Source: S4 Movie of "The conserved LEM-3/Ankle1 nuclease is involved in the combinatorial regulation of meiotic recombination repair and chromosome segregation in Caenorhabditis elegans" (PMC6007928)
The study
The authors combine mutations in the nuclease LEM-3 with mutations in other DNA repair proteins, including SLX-4, a scaffold for several nucleases that process meiotic recombination intermediates. They examine meiotic prophase in the germline and film the two meiotic divisions.

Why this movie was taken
It shows a lem-3; slx-4 double mutant embryo going through meiosis I and II, filmed in utero in a living worm paralysed with levamisole. It belongs to a set with wild type (S1), lem-3 (S2) and slx-4 (S3). The single greyscale channel is mCherry::Histone H2B, which marks chromatin; nuclei of other cells of the worm can also carry signal. Spinning-disk confocal, one panel, one image every 10 s; 171 frames in the file. No clock or scale bar is visible in the first and last frames, and the pixel size is not given.

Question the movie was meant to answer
How do the chromosomes behave and separate in the first and second meiotic divisions when both LEM-3 and SLX-4 are missing?

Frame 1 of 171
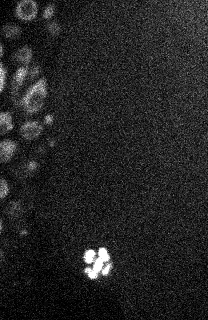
The bright cluster is the maternal chromosome set of a C. elegans egg in meiosis, marked by mCherry::H2B and filmed inside the mother. Normally six homologue pairs, each held together by a crossover and sister cohesion, condense into compact bivalents and congress on a small acentrosomal spindle. Separase-dependent cohesin loss lets homologues part at anaphase I and sisters at anaphase II, and each division discards one set into a polar body. Separation also requires the DNA itself to be disentangled: SLX-4 brings together nucleases that cut recombination intermediates, and LEM-3, which cuts bridges at the midbody of dividing embryonic cells (PMC5820297), may deal with links that escape them. With both missing, the film asks whether unresolved connections hold chromosomes together as the spindle pulls.

The egg is now before anaphase I, probably in prometaphase or metaphase I. Its chromatin forms about five resolvable, compact bodies, one central and the others around it, resembling the end-on rosette of bivalents known from wild type. The lower body is lobed. It may be two bivalents overlapping, so five outlines do not show that one is missing, or two homologues joined only by a thin DNA link, as reported in slx-4 oocytes (PMC3715425). No chromatin strands trail from the group, but links within bivalents would be invisible here. The dimmer, often ring-shaped nuclei alongside are most likely germline nuclei of the neighbouring gonad arm, with prophase chromatin around a large nucleolus.

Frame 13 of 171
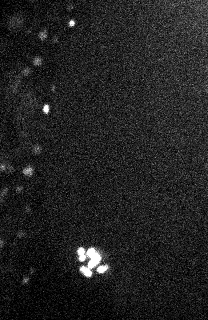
The egg is still before anaphase I: over about two minutes its chromosomes turn and shift against one another, but no two sets move apart. The group keeps roughly its original span, so the spindle has not begun net separation, and homologues are presumably still held by cohesion and crossovers.

The body at one edge, at first a single rounded mass, gradually resolves into two joined lobes, while its neighbour merges visually with the central one. The lobes may be the two homologues of a bivalent turning into side view, as bivalents orient or the spindle rotates. They could also be two bivalents that overlapped earlier, or a loosened pair held by a thin DNA link, so this is not evidence of homologue release. No strands link the bodies, but tethers would be expected to show only under anaphase tension.

The surrounding ring-shaped nuclei fade together within about 20 s, indicating a change of focal plane rather than chromatin loss. They are most likely prophase germline nuclei. The compact bright dots are probably sperm, whose chromatin is tightly packed, in or near the spermatheca that the egg has just passed through.

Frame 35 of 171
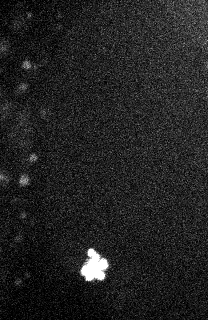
The bivalents crowd together until the gaps between them close, probably as they complete congression or turn on a rotating meiosis I spindle. About two minutes into this interval, around six bodies can still be distinguished, some out of focus. This fits six bivalents and supports the earlier caution that five outlines did not mean one was missing. If so, homologues are still paired, and losing both proteins has not visibly unlinked them.

The last gaps then disappear within about 40 s, as the bodies brighten into one continuous mass. The group's overall span changes little, however, so this is mostly overlap and infilling rather than a strong contraction of the whole set, and saturation exaggerates it; it does not show that chromosomes are fused.

One two-lobed body projects from the mass and then sits closer to it. It could be a bivalent late to congress, or one seen side-on at the edge of a tilted spindle; a chromatin bridge is not indicated, because no second set has moved away. Anaphase I has not visibly begun.

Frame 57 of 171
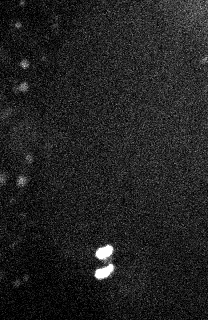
The egg compacts its chromosomes and then enters anaphase I. Over the first 80 s the projecting body joins the group, which favours a late or side-on bivalent over a detached chromosome, and the whole set shrinks by about a fifth, as expected when a wild-type spindle shortens and rotates before anaphase. It holds this form for nearly a minute. A cleft then crosses it at about 7:50, when cohesion between homologues has presumably been released, and within 90 s widens into a clear gap between two similar-sized, roughly parallel plates. Most homologues have therefore parted despite the loss of both proteins, although saturated signal prevents counting chromosomes in each set.

The separation is probably not clean. H2B signal spans the gap as the sets part, narrowing toward one side, where a lobe of one plate lies close to the other. It stays well above the light around the outer faces of the plates, so glow from the two masses does not explain it. In the wild-type film of this set the gap is darker at the same spacing, although its darker background could hide the faintest strands. A thin chromatin bridge from unresolved recombination intermediates fits best; a lagging segment would look similar. If it is a tether, it has not stopped the bulk movement. No polar body is distinguishable yet, so which set will be discarded is unknown.

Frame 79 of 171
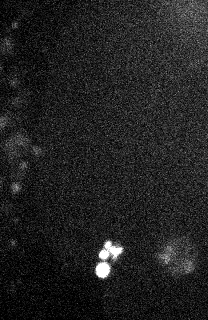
The egg completes anaphase I and appears to enter meiosis II. The two chromosome sets keep moving apart for about 80 s. For the first 30 s a faint thread still crosses the gap on one side, then it falls to background. This favours a real bridge that was stretched thin, cut or broken; DNA lacking detectable H2B could persist, so the dark gap does not show complete release.

One set then rounds into a compact ball, probably the first polar body, though no membrane is visible to confirm its extrusion. The other dims and returns, most likely by leaving and re-entering focus, and over the last minute opens into several joined bodies. It is probably the retained set, with its chromosomes individualising and reorienting on a new meiosis II spindle. Sisters should still be held by cohesin, so these bodies are not evidence of anaphase II.

The sets now lie close together again. A polar body that stays near the meiosis II chromosomes was reported in mutants with impaired junction resolution (PMC3715425), so a tether remains possible, but tilting could also reduce their apparent distance.

The large diffuse nucleus nearby lies outside this egg's outline, so it probably belongs to a neighbouring, older embryo. It moves away from the meiotic chromosomes, and its H2B becomes patchy, perhaps as its chromatin begins to condense.

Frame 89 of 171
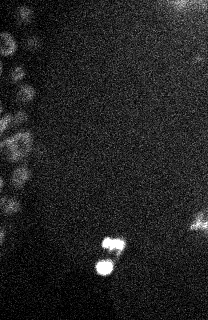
The egg is probably assembling its metaphase II plate. Over about 100 s the retained chromosomes gather from an open cluster into a short, lobed row. The body nearest the presumed polar body lags at first, becomes isolated about halfway through, then moves away from the compact ball and merges with the others. This looks like congression on a new meiosis II spindle. It also argues against a strong tether holding that chromosome to the discarded set, although rotation of the spindle could produce part of the apparent movement. Sisters have not visibly parted, so anaphase II has not begun.

A faint H2B-positive tail now extends from the other end of the row toward the ball, weakly visible about 20 s earlier and clearer now. It could be a chromatin link left unresolved without LEM-3 and SLX-4, so the dark gap seen after anaphase I did not rule out a persistent connection. A chromosome partly out of focus would look similar, and the tail does not clearly reach the ball. The ball's brief dimming and recovery fits focus drift.

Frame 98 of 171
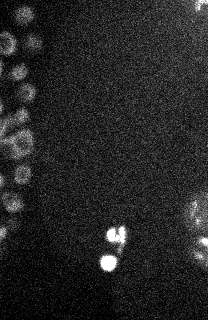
The egg's retained chromosomes rearrange without separating, probably still in prometaphase or metaphase II. They stay joined for the first 40 s or so, then a cleft deepens between a rounded mass and a narrow, plate-like one, which remain connected by H2B signal at one point. The span of the whole group does not increase, as it should if the spindle were pulling two sets apart. The cleft is therefore better read as chromosomes seen side by side, or regrouping on a rotating spindle, than as sister separation, and sisters are presumably still held by cohesin.

The tail from the plate-like body brightens and lengthens within about 20–40 s, then thins, still pointing toward the presumed first polar body at the end. Its persistence makes a briefly defocused chromosome less likely and favours stretched chromatin, probably an unresolved connection from meiosis I. Its far end fades near the ball, so attachment remains unproven, and whether it is being pulled or only reoriented is unclear.

In the neighbouring embryo, bright clumps of H2B now stand out, probably chromosomes condensing for mitosis.

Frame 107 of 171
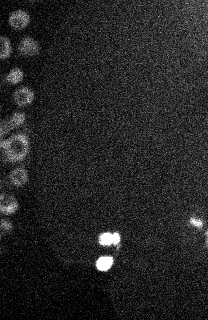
The egg's retained chromosomes draw into a probable meiosis II metaphase plate. Over about 90 s the cleft between the rounded and plate-like bodies fills in, first at its narrow junction and then more broadly, leaving one compact, slightly notched bar. It lies crosswise to the direction of the presumed first polar body, as a metaphase II plate would on a spindle pointing toward the cortex. Sisters are therefore probably still held by cohesin, although a tilt that overlaps two separated sets could look similar.

The H2B-positive tail stays attached to the same end of the bar. It thins, looks beaded, and about midway through nearly spans the gap to the ball, which strengthens the case for a chromatin link left from meiosis I. By the end only a faint, short strand remains. The bar has meanwhile moved slightly closer to the ball, so slackening or loss of focus explains the fading as well as breakage would; resolution of the link is not shown.

The neighbouring embryo's clumped chromosomes come into view as a tighter bright group, probably approaching mitotic metaphase.

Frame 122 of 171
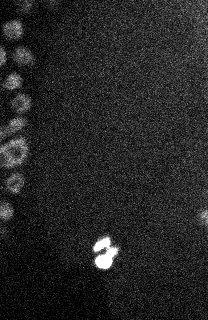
The egg now appears to enter anaphase II, with separase presumably cleaving the remaining sister cohesion. The bar first thickens along the axis toward the presumed first polar body, then within about 30 s splits into two chromatin bodies. One moves up against the polar body, as expected for the set destined for the second polar body; the other stays inward as an oblique plate roughly parallel to it. This supports the reading of the bar as a metaphase II plate.

Separation is incomplete. The sets part quickly over the first 50 s, then gain little distance over the next 100 s, while H2B signal joins them on one side, narrowing to a thin neck by the end. This persistence suggests a chromatin bridge, probably from links left uncut without LEM-3 and SLX-4, although a lagging chromosome or tilted, overlapping plates could look similar. The earlier tail lay on this same side but is now hidden in the merged signal, so its fate is unknown.

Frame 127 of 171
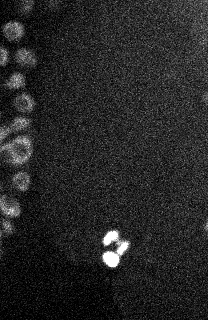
The egg's meiosis II products are now sorting into three chromatin masses, in late anaphase II: the presumed first polar body, the set probably destined for the second polar body, and the inward set the egg should keep. Over 50 s the outward set, previously merged with the polar body, becomes a distinct oblong joined to it only at a narrow contact. It lies beside the polar body and askew to the inward set, and looks smaller, which could mean tilt or unequal segregation. It could even be lagging chromatin, with the rest of its set hidden against the ball.

The two meiosis II sets remain connected on the same side. The inward set becomes more compact, and the neck fades into a faint, thin H2B-positive strand without the sets moving much farther apart. This favours a stretched chromatin bridge over simple overlap of plates, consistent with links left uncut without LEM-3 and SLX-4, although out-of-focus chromatin could contribute. No clear break is visible.

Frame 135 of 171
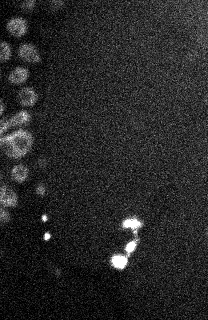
The egg has the inward set still connected to the outward set in late anaphase II. For about 70 s the inward set draws away only slightly, while a faint H2B-positive strand from its same side runs toward the outward set, fading at times but never clearly gone. The outward set narrows into a rod anchored at one end to the presumed first polar body.

In the last 10 s the view changes abruptly: compact dots, probably sperm, appear beside the egg, and all three masses line up as a chain. The neighbouring germline nuclei shift together by only about a fifth of a nuclear width and stay recognisable, so the tissue has probably moved and the egg tilted; sudden spindle movement is unlikely. The new view exposes a thin, beaded thread between the inward and outward sets, making simple overlap less likely and strengthening the case for a chromatin bridge, probably DNA links left uncut without LEM-3 and SLX-4. In the wild-type film of this set the meiosis II sets were cleanly apart within about two minutes of splitting; here they are still joined after about four.

The outward set's narrow junction with the polar body also persists, perhaps the earlier meiosis I tail, though close contact would look similar. The broader inward set and shorter rod probably reflect the new view, not chromatin transfer.

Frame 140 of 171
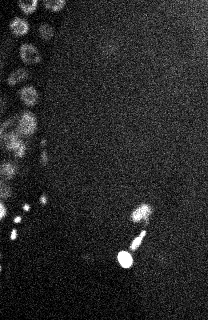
The egg's meiosis II sets are still pulling apart in late anaphase II, and the link between them probably bears tension. Over 50 s the inward set turns oblique and moves modestly farther from both other masses. The outward set lengthens from a short rod into a tapered body, its drawn-out tip pointing at the H2B-positive strand that hangs from the inward set. Chromatin stretched along an uncut DNA connection would take this shape, although a rod tilting into the focal plane could too.

The strand stays visible for about 40 s, then fades to a short stub on the inward set, and the junction between outward set and presumed polar body darkens in the same final frame. Both links may have thinned, broken or left focus; one frame cannot show resolution. The inward set also becomes dimmer and grainier while the polar body stays bright. This could be early decondensation toward a pronucleus, but defocus of that end alone, which would also dim the strand, is equally plausible.

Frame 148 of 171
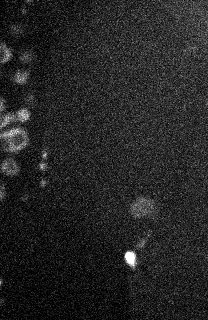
The egg is probably leaving meiosis II, with its retained chromosomes decondensing toward a maternal pronucleus as CDK activity falls and a nuclear envelope reforms. Over 80 s the inward set changes from a bright, lobed mass into a larger, rounder and much dimmer one, as the same H2B spread through a bigger volume would look. Focus shifts dim everything midway and again at the end. In between, however, the outward set and presumed first polar body return to near full brightness while the inward set stays pale and swollen, which favours decondensation over the defocus considered earlier.

The outward set remains a condensed rod meeting the polar body, so the darker junction noted before was not clear separation. Its thin, beaded tip still reaches toward the inward set without visibly joining it. A chromatin link left uncut without LEM-3 and SLX-4 may therefore persist as the pronucleus forms, though a broken, unretracted strand would look similar.

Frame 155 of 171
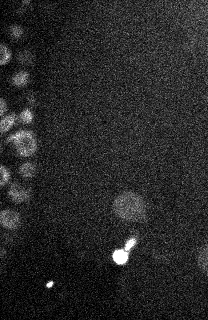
The egg's retained chromosomes are now very probably forming the maternal pronucleus: over 70 s the inward set expands from a dim oval into a larger, nearly round and evenly H2B-labelled nucleus. A reforming envelope and nuclear import would drive such swelling. A focus loss midway blurs the other two masses, but both return bright and sharp while the pronucleus stays dim, strengthening the case for decondensation over defocus. The discarded sets stay condensed, so they do not share the pronucleus's decondensation.

The outward set remains against the presumed first polar body as a short, bright rod. Its beaded tip first stretches toward the pronucleus, but after focus returns only a faint haze lies beyond the rod, with no continuous strand. The pronucleus keeps a slight corner on that side, perhaps marking an anchored link. The tether may have broken, retracted, decondensed or left focus; pronuclear formation evidently did not wait for visibly clean separation.

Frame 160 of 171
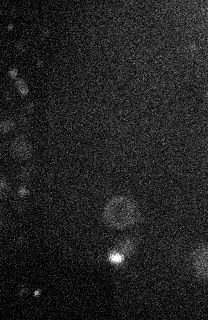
The egg's maternal pronucleus continues to mature: over 50 s it becomes rounder, and its H2B signal ends up stronger at the rim than in the centre. This fits decondensed chromatin lying against a reformed nuclear envelope, although the envelope itself is unlabelled and a new optical section could also reveal the ring. The pronucleus stays close to the presumed first polar body and has not begun visible migration toward a sperm pronucleus.

The outward set first keeps its condensed rod, with a faint H2B haze extending from the tip toward the pronucleus for about 20 s. Over the last 30 s the rod fades into a broad smear, and the polar body shrinks and dims. The surrounding nuclei fade at the same time, so a focal shift explains this better than decondensation or chromatin loss. The pronucleus's corner is less obvious, which weakly argues against an anchored link. No continuous thread is visible, but resolution of the bridge remains unproven.

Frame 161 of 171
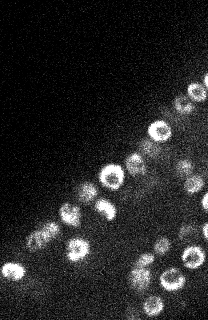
The egg cannot have done this in 10 s. Its pronucleus, outward set and presumed first polar body all vanish at once, replaced by about twenty smaller nuclei, many of them H2B-bright rings around dark centres. The worm probably moved, or the focus or field jumped to other tissue; a cut in the film is also possible. This is neither cleavage nor chromatin breakdown, and it says nothing about whether the bridge resolved.

The new nuclei line a slanting tissue edge, with others across a nucleus-poor interior. They are most likely germline nuclei around a gonad arm, where prophase chromosomes surround a large nucleolus and leave a hollow centre, and where the interior is the shared cytoplasm of the rachis. The wild-type and lem-3 films of this set show the same arrangement beside the uterus. An older embryo is much less likely, though cell outlines are unlabelled. The bent, solid bright nucleus may hold chromatin gathered to one side of its nucleolus, compacted chromatin, or simply be cut differently by the focal plane; one frame cannot show division or death. The pronucleus's fate is now unobserved.

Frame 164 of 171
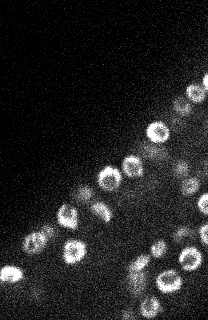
The tissue now in view shows no division or death over 30 s. The same nuclei keep their neighbours and drift together by only a small fraction of a nuclear width. They change most in one step midway, some dimming as others brighten or reveal hollow centres, so a slightly different depth is being sectioned, not chromatin being remodelled.

That new section supports their identity as germline: several nuclei that looked grainy or solid prove to be shells of H2B around a dark centre, some thicker on one side. Chromosomes surrounding or displaced beside a large nucleolus, as in prophase nuclei of a gonad arm, would look like this. The bent nucleus becomes a dimmer, narrower band in the same step, so its outline depends on the depth of the cut and cannot yet show whether its chromatin is compacted.

The meiotic egg has not returned, so its pronucleus and any remaining bridge are still unobserved.

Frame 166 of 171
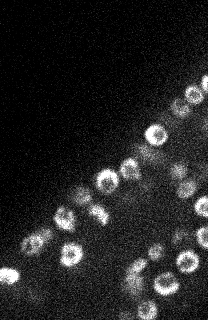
The tissue does not visibly change its state over these 20 s: no nucleus divides, condenses or disappears, and all keep the same neighbours while drifting together by a small fraction of a nuclear width. A shared drift like this points to slow movement of the worm or stage rather than nuclei migrating on their own. The H2B shells around dark centres persist, as expected of prophase germline nuclei, whose chromatin changes little over tens of seconds.

The bent nucleus briefly looks like a crescent curving around a darker area, then a ragged band. It may be chromatin beside a nucleolus, cut near its edge, although the change is close to the noise. The meiotic egg is still out of view, so the fate of its bridge stays unknown.

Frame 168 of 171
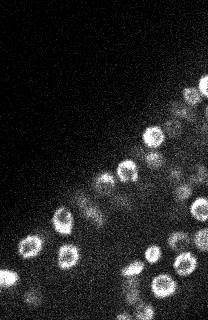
The tissue again shows no division, death or chromatin remodelling. Its nuclei barely change for 10 s, then nearly all change in one step, some fading while neighbours brighten or open into rings, so the focal plane has moved to another depth.

The new section reaches nuclei that were mostly out of plane: a small dim one becomes a bright oval with a slightly darker middle, and a faint patch beside it becomes an H2B crescent around a dark space, probably a nucleolus. The bent nucleus fades into a long, weak smear with its neighbour, as the edge of a nucleus leaving focus would.

Small, elongated nuclei lie among larger round shells. Most are probably germline nuclei of the gonad arm cut off-centre, though some could be somatic gonad cells. The meiotic egg, and the fate of its bridge, remain out of view.

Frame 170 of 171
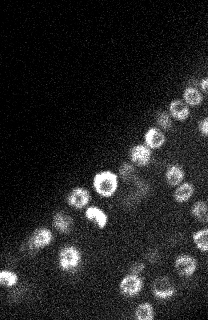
The tissue still shows no division or death in progress. The focus moves through it in two steps over 20 s, and nuclei along the edge brighten into H2B rings while small, elongated ones deeper inside fade.

The bent nucleus returns from a weak smear to a crescent, then to a solid, bright bean much like the one first seen. Chromatin cannot plausibly recondense this fast while its neighbours change with depth, so its fading was sectioning. Its shape is probably chromatin pushed to one side of a nucleolus, since crescent-shaped nuclei also occur in the gonad arms of the wild-type and lem-3 films of this set. A somatic or dying cell is not excluded by one marker.

Ring-like nuclei now form a more regular row along the edge, with others across a nucleus-poor interior. Germline nuclei around a shared cytoplasmic core, the rachis, look like this. The meiotic egg remains unseen, leaving its bridge unresolved.

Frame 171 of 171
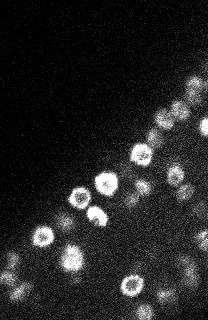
The tissue still shows no division or death: within 10 s many of its nuclei change together while keeping their places, so the focus has stepped to another depth. Two edge nuclei that looked grainy are now cut through their middles as clear H2B shells around dark centres, while others along the edge and deeper inside dim.

The bent nucleus now looks like a thick chromatin cap curving around a darker pocket. This favours chromatin pushed to one side of a nucleolus over a uniformly compacted or dying nucleus. Such asymmetry fits early prophase germline nuclei and, with the row of shells, a gonad arm.

The meiotic egg never returns. What the film supports is that, without LEM-3 and SLX-4, most chromatin still segregated in both divisions, with probable chromatin links in anaphase I and again through late anaphase II, and the maternal pronucleus formed anyway. Whether the last bridge was eventually cut, broken or retained remains unobserved.

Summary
The C. elegans egg segregates chromosomes twice on acentrosomal spindles: cohesin loss frees homologues, then sisters, while nucleases must cut remaining DNA links. Here, without LEM-3 and SLX-4, H2B-labelled chromosomes formed compact bodies, probably six bivalents (frame 1), which merged by about 5:00 and compacted by 7:00. Anaphase I began at about 7:50, and two similar-sized sets were clearly apart by 9:20, with a faint thread between them until about 9:50. One rounded into a presumed first polar body by 13:00. The retained set reopened and regrouped, trailing a chromatin tail toward that body (14:40), and formed a probable metaphase II bar by 17:40.

Anaphase II began at about 18:20, but the sets stayed joined. At 22:20 the polar body, outward set and inward set formed a chain with a thin, beaded thread between the meiosis II sets. From about 23–26 min the inward set swelled into a probable maternal pronucleus, while the outward set stayed condensed. At 26:40 the view jumped to other tissue, most likely a gonad arm, where no division was seen until 28:20.

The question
The movie answers partly. Chromosomes condensed and gathered, and most chromatin separated in both divisions. Separation was not clean: a thin link crossed the anaphase I gap (frames 49–60), a tail appeared in meiosis II before anaphase II (frames 87–107), and anaphase II sets stayed joined by a narrowing neck and beaded thread (frames 111–139, clearest at 135). Probable chromatin bridges are therefore the main defect, consistent with unresolved recombination links. The companion films support this. Wild type and lem-3 show no comparable lasting link, and wild-type anaphase II sets clear within about two minutes. The slx-4 film has a link at one edge of anaphase I that clears, then a clean anaphase II. A bridge lasting through late anaphase II thus appears only in the double mutant, but with so few embryos this is suggestive. Saturation, focal shifts and a single plane leave lagging chromatin possible. Final resolution is unseen, because the egg disappears at frame 161.

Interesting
1. The tail before anaphase II points toward the first polar body, and all three products later form a chain. A meiosis I link may survive into meiosis II. In other mutants with impaired junction resolution, the first polar body also stays near the meiosis II chromosomes (PMC3715425). Confidence: moderate for the tail, low for attachment. Test: fast z-stacks with a membrane marker, and spo-11 mutants to remove programmed breaks.

2. The pronucleus swelled before clean separation was visible, while the outward set stayed condensed. Anaphase II followed anaphase I by about 10.5 min, against nearly 12 in the wild-type film, so the links caused no obvious delay. Meiotic exit may not wait for bridge resolution, and nuclear assembly may depend on cytoplasm that polar bodies lack. Confidence: fairly high for swelling, low for the mechanism. Test: film nuclear-envelope and membrane markers with H2B, compare exit timing in many embryos, and follow the thread into first mitosis.

3. The outward meiosis II set often looked smaller than the inward set. Tethered chromosomes might be drawn back into the egg, causing aneuploidy; lem-3; slx-4 mothers are known to give only inviable progeny (PMC5820297), though bridges in later divisions could also explain that. Confidence: low, since tilt and saturation distort size. Test: unsaturated volumetric H2B measurements and chromosome FISH in embryos.

